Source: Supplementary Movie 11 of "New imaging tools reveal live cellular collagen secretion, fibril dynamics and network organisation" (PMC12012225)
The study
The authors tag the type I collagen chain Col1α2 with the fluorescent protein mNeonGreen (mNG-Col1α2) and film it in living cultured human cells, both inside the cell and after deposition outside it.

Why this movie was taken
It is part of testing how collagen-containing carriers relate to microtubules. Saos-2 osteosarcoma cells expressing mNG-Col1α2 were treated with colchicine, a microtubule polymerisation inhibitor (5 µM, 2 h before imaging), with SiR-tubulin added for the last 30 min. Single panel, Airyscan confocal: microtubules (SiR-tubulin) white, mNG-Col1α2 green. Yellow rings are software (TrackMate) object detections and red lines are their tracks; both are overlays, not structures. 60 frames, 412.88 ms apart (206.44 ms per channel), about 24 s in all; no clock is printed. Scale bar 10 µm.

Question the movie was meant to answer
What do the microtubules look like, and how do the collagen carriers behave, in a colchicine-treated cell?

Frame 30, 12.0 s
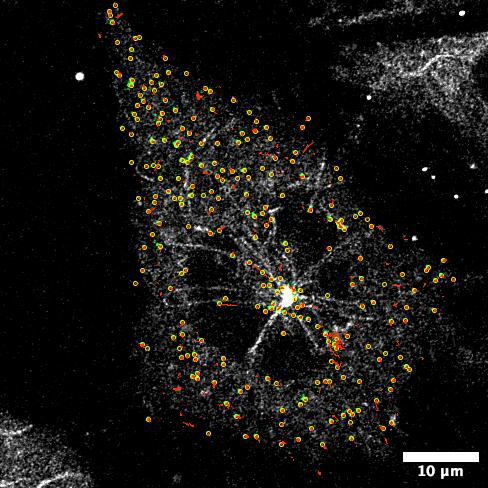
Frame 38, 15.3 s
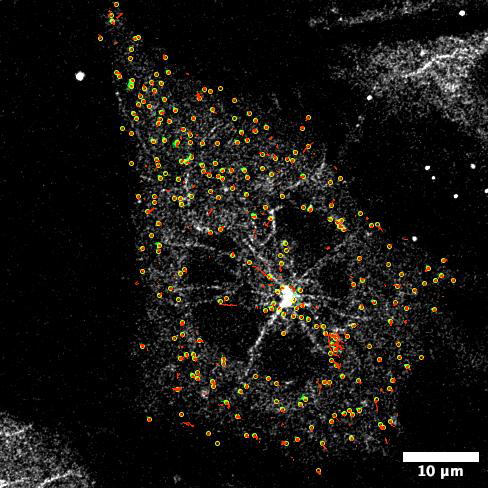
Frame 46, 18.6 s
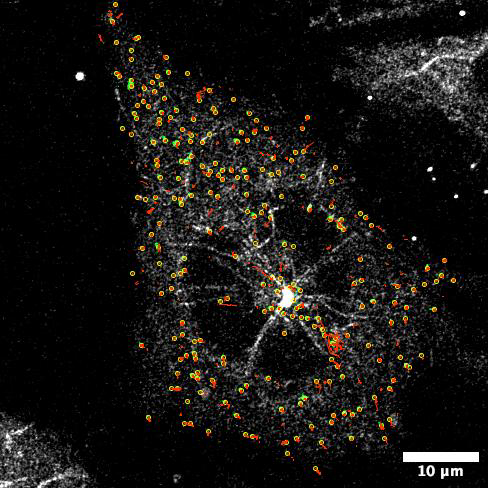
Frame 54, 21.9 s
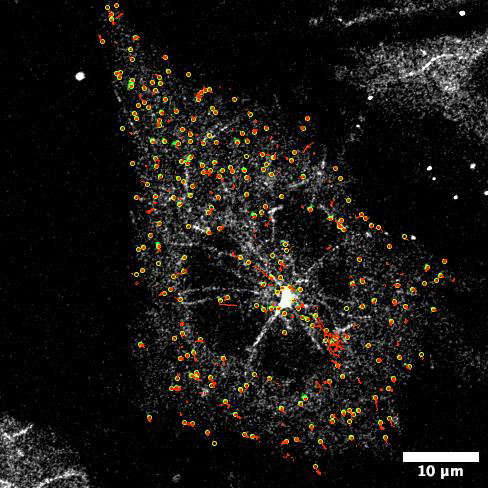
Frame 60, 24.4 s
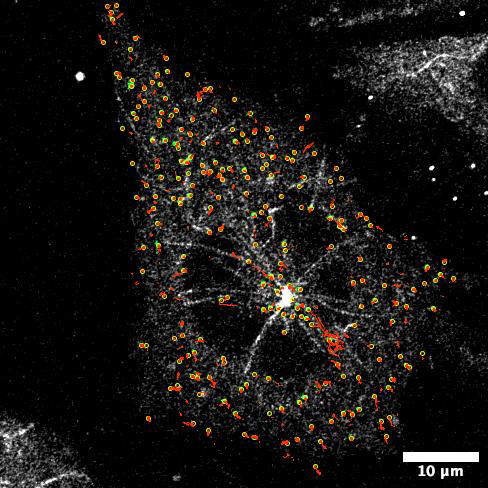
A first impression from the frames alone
Collagen carriers leave one crowded pool in succession along a single residual path. Seen: the tangle's collagen first drifts inward over several seconds, then one punctum leaves at about 14.5 s and another at about 18.6 s on the same line. They meet, and one punctum with visible mNG-Col1α2 continues inward at about 0.5 µm/s. Elsewhere bright puncta hold position. Inference: this is a local hub that still has a usable track, perhaps a Golgi mini-stack or ER-exit cluster served by dynein. The meeting and single onward punctum could be fusion, passing, or one object being lost by tracking.

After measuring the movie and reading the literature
Surviving filament carries collagen despite colchicine
In one drug-treated bone cancer cell described as having only stationary collagen packages, two packages left a crowded spot one after the other toward the cell centre, and the first ran along a surviving filament that was itself swinging sideways.

Limits first. This is one hub in one cell: two departures and one meeting. Cause, motor, fusion and the nature of the collagen pool are untested, and a filament is established under only part of the movement.

Colchicine should remove the tracks that collagen carriers use, and the caption says that carriers stay still and no intact microtubules are visible. This cell keeps a sparse aster, while the untreated cell has a dense array. Nearly all carriers are indeed arrested: 11 of 320 tracks move over 1 µm in 5 s, against 82 of 206 untreated.

The reported exception is real. Kymographs of collagen-only pixels show continuous sloped lines from the pool toward the centrosome. Carrier A runs at 0.77 µm/s, stalls for about 3 s, then goes on at 0.44 µm/s. Carrier B follows at 0.38 µm/s and reaches A just as A restarts; one blob continues. The hub is not unique: one spot elsewhere creeps inward and another outward.

During A's first run a tubulin filament lies within 0.14 µm of its line in 7 of 7 frames, matched by 0 of 65 rotated copies of the path. The outward mover also sits on a filament. The second run does not pass (3 of 10 frames; 11 of 65 rotated paths do as well), B is weak, and the NW mover shows no clear filament. Painted rings and tracks hide much of that area, so this is missing evidence rather than proof of absence.

The filament swings sideways by about 1.5 µm and reaches A's line as A leaves, while most of the aster is steady. The pool's early drift goes the same way but not in lockstep with the filament. Whether the swing enables departure rests on one coincidence.

Fusion is undecided: A's signal doubles to about A plus B, but 9 of 42 other bright tracks do likewise, and A was as bright earlier. The drugged HT1080 cell has no run over 1.5 µm, but 0 of 112 against 2 of 314 cannot separate the cells, and one of the two may be a linking error.

The best reading is ordinary: microtubule loss was incomplete, and carriers on survivors can still run. Inward procollagen vesicles are known (PMC10511052). What is left as new is a surviving-filament run in a cell captioned as arrested, which fits the paper's claim of microtubule dependence. Raw channels without overlays from several partly depolymerised cells would test the sweep and the meeting.

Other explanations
1. Overlay or tracking artefact for A. Against: slope in collagen-only pixels. About 0.04. It could explain the second automatic 'fast track' in the pool.
2. Passive drag by moving filament or pool. For the early drift: pool centroid shifts about 1 µm in frames 1-24 while the filament swings the same way. Against lockstep: A shifts about 0.5 µm, filament about 0.9 µm. About 0.4 for the drift. Against for the run: 1.8 µm along the filament in 2.5 s while the filament moves only slowly sideways. About 0.04 for the run.
3. Diffusion: one directed, start-stop run on a line; about 0.02 for the first run, not excluded for the slow NW mover.
4. Meeting: fusion or docking about 0.4; passing or loss of B's detection about 0.35; unresolved co-transport about 0.25. Intensity cannot decide (9 of 42).
5. Pool: Golgi mini-stack, ER-exit cluster, endosome or crowded vesicles: cannot tell.
6. Sweep is coincidence with departure: about 0.75, since the event is single and there is no perturbation.

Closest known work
NEAREST OPENED: PMC12012225 (source; text passages, figures, supplement). Same: these carriers run on microtubules at 0.79 µm/s when untreated. Differs: it reports arrest after colchicine. New here: a run on a filament that survived, seen in 1 cell.
PMC10511052 (opened, passages): procollagen IV vesicles of 300-500 nm travel inward from ER to Golgi in HT-1080. Same: inward collagen carriers. Differs: collagen IV, Golgi bleached to define direction, no surviving filament in the passages read.
PMC4021352 (opened, abstract passage only): opposing motors drive ER-Golgi carriers. No surviving-track case in what I read.
PMC13015778 (opened, passages): hypothesis that cargo co-migrates with moving microtubules, mainly neuronal nuclei. Resembles the shared early drift.
PMC4127178 (opened, passages): pivoting microtubules find kinetochores and other targets. Same geometry as the sweep; no vesicle pick-up in what I read.
PMC5665954 (search abstract only): RAB6 carriers leave Golgi hotspots near microtubules; similar serial exit, different cargo.

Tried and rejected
Filament under the second run: not shown (3 of 10 frames; 11 of 65 rotated paths equal it); overlays cover that stretch. Both runs pooled: 5 of 65 rotated paths match, so borderline. Filament under B: weak and off by 0.2 µm in 3 of 4 frames. Fusion from summed intensity: not discriminating (9 of 42). Fixed track: rejected. Lockstep of A with the filament before frame 21: not seen, and the ridge jumps to another filament in frames 16 and 31. Comparison with the drugged HT1080 cell at the 1.5 µm cut-off: 2 of 314 against 0 of 112 cannot separate them; the share over 1 µm is even higher there (7.1% against 3.5%). 'Only this hub moves': rejected. Ring-template detection failed late because red tracks overpaint rings.

